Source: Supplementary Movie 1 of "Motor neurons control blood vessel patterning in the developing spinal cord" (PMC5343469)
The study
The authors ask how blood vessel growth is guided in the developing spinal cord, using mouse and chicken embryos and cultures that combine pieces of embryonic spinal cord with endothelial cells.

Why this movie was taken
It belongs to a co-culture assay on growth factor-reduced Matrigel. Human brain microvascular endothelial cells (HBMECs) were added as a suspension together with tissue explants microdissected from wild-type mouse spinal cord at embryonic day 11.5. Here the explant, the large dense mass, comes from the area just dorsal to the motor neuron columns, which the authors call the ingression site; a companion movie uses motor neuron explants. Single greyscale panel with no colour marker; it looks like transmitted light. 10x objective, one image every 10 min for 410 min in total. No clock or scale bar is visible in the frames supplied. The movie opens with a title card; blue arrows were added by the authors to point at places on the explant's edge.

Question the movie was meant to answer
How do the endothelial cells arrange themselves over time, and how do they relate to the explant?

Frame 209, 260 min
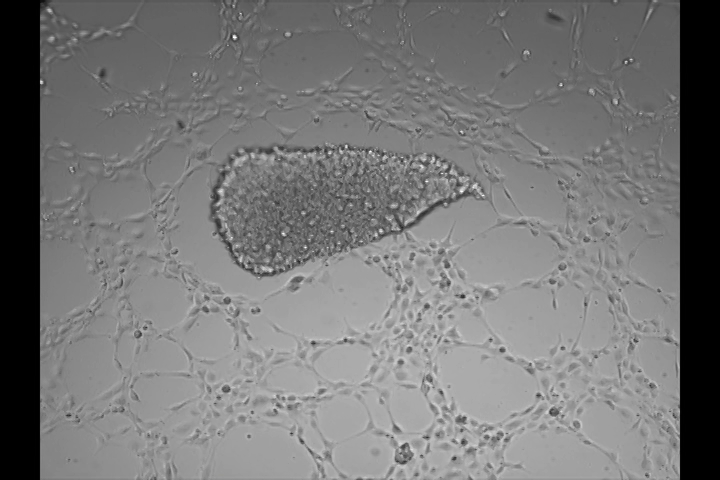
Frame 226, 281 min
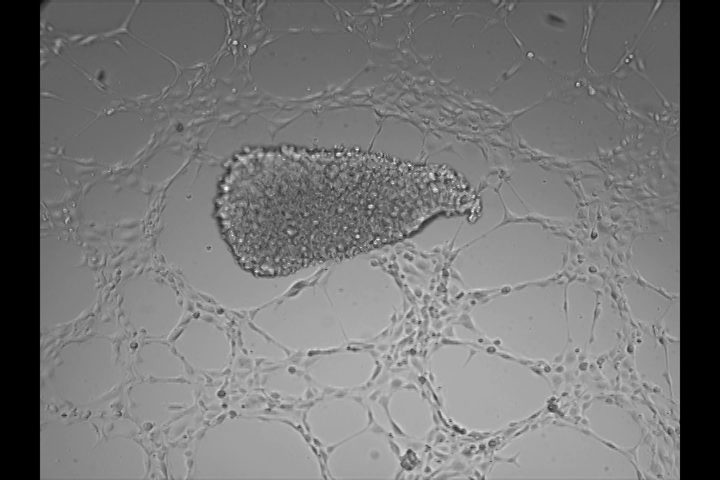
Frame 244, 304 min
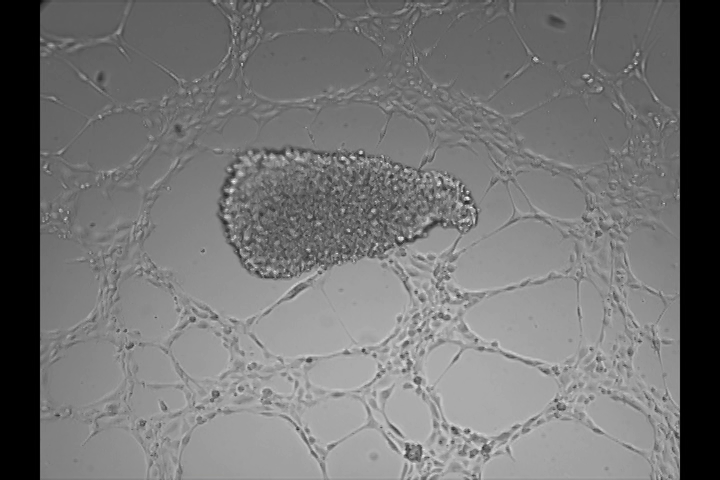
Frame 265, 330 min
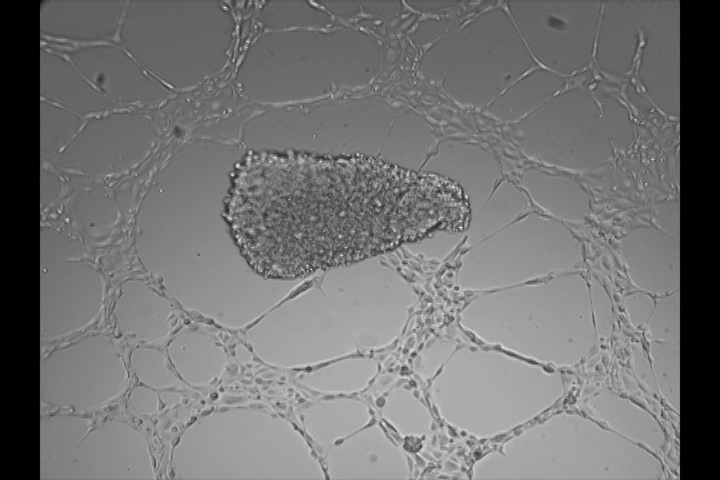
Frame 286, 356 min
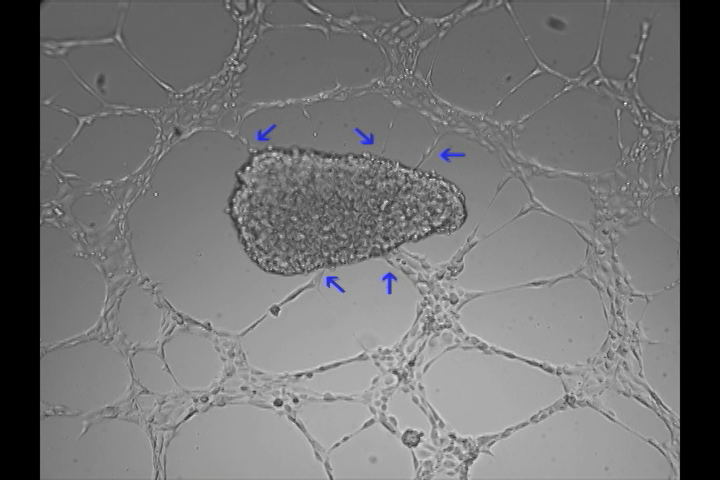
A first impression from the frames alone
Knob-tipped process from the cord reaches the blunt margin, withdraws, and a small body ends up beside the cord. Seen: around 269 min a long thin process from the cell near the upper blunt corner runs along the blunt end and finishes in a dark knob at or almost at the explant margin. By 280-281 min the process and knob lie farther out. By 292 min the process has faded and a small round body sits in the gap. A similar body is then nearer the cord in each later image and stays beside it from about 384 min. The notes treat the blunt end as facing mostly bare gel, and the authors' arrows do not mark this site. Inference: this was a failed endothelial contact that drew back with a swollen tip, or a thin tether that pulled a small body, perhaps a shed neural cell or fragment, from explant to cord. The second reading would mean the network can strip material from the tissue. The gap would then be a place where contacts are tried and lost, not a place where cells never go. A loose dead cell moved by gel or fluid is the ordinary alternative.

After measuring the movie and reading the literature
One loose body drifts from explant to cord
In a dish, one tiny round body at the edge of a piece of embryonic spinal cord was met by a thin cell process, then drifted sideways to a nearby endothelial cord after the process had drawn back; three other loose bodies that were followed did not end up at a cord, and what moved this one is unknown.

The first reader's sequence is real, as a single event. A thin process from the upper corner ends at a small body against the blunt rim at image 7; both are clear of the rim one image later. The body was followed to its place beside the cord, so knob and later body are one object.

The key test for the cause, tracking the gel, could not be done: bare gel gave no reliable texture, although the same routine found the body, cord and explant. Other tests came out against a simple gel-carriage account. The body moved sideways at 5-6 px per image while nearby cord patches moved about 0-3. Of four loose bodies followed in two movies, only this one ended at a cord. Body 2 stopped in mid-gap and reversed; the upper-gap body jumped towards the explant and remained in mid-gap; in Movie 2 a body approached the cord and a body, probably the same, was clear of it at the end. I withdraw my earlier reading of the upper-gap body.

What does hold for this body concerns the visible process. A towed body should travel along the shaft, and a swollen tip should withdraw with it. This body crossed sideways and kept moving at images 12-13, when the last 17-20 px before it showed no shaft above bare-gel contrast. That measurement used base points set by eye and its controls were contaminated at images 8-9. A second body also left the rim with no visible process, so release does not require one that can be seen. A thread below resolution is not excluded.

I favour, at about 40%, a loose body touched by a brief process and carried with gel drawn to the network. It slowed near the cord and then moved with it, and endothelial cells are known to recruit Matrigel (PMC6327038). A fine sideways thread and loose drift remain serious rivals. Origin, neural or endothelial, is untested.

In this one place the process reached the blunt rim and was lost, so this part of the gap was explored; whether that is general was not counted. The paper counts touching tubes and marks lasting contacts. In its text, Figure 4, Supplementary Figure 7 and review file I found no account of carried bodies or transient contacts. This is an ordinary event of low interest, useful mainly as a caution in reading the gap.

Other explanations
1. A sideways thread too fine for this resolution (about 25%). For: nearly straight, faster than the cord; only body 1 goes to a cord. Against: none seen; the visible shaft points elsewhere.
2. Loose drift in medium or over the gel surface (about 15%). For: body 2 reverses, the upper-gap body moves about 10 px in one interval, and bodies differ in direction. Against: body 1 has a steady path and then stays with the cord. Stage drift is excluded as the main cause: many specks fixed, explant patches move 0-2 px.
3. Small motile cell such as an embryonic macrophage (about 8%). For: directed motion. Against: small, round, unpolarised.
4. Pinched-off swollen tip of the process (about 7%). For: contact and withdrawal are real. Against: the body did not withdraw with the shaft, and a body was already at the rim when the process was first seen ending there.
5. Towing along the visible process (about 5%). Against: direction, and motion after visible loss of the shaft.
Neural or HBMEC origin cannot be told; the dark rim hides the body before image 7.

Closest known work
Nearest: PMC6327038 (opened). Same: endothelial networks on Matrigel draw in objects as they form. Differs: beads embedded in the gel, HUVECs, no neural explant, matrix motion actually measured. New here is only one unlabelled body that reached a cord from an explant rim after a brief process contact.
PMC6946139 (opened): endothelial sprout protrusions grow and retract within minutes or less and displace matrix; 3D, no carried body.
PMC9600603 (opened): mentions gel contraction in 2D models; no carried bodies.
PMC6750930 and PMC4181976 (search listing only): about 30 nm macrophage membrane particles; glial retraction on contact. Different scale or system.

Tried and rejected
My earlier statement that the upper-gap body of Movie 1 drifted to the cord is withdrawn: it lies in mid-gap at image 34, and automatic tracking after about image 28 locked onto a fixed speck. My statement that the Movie 2 body simply stayed with the cord is narrowed. Nearest-peak tracking of body 1 jumped to the rim and was replaced. Explant area was unreliable. Bare-gel correlation gave no usable flow. Automatic shaft tracing and body-edge distances were contaminated. Body 2 late moved right at 1.9 px per image, faster than the rim (0.3-0.9), so simple co-movement with the explant does not fit either. No micron values: no scale bar.

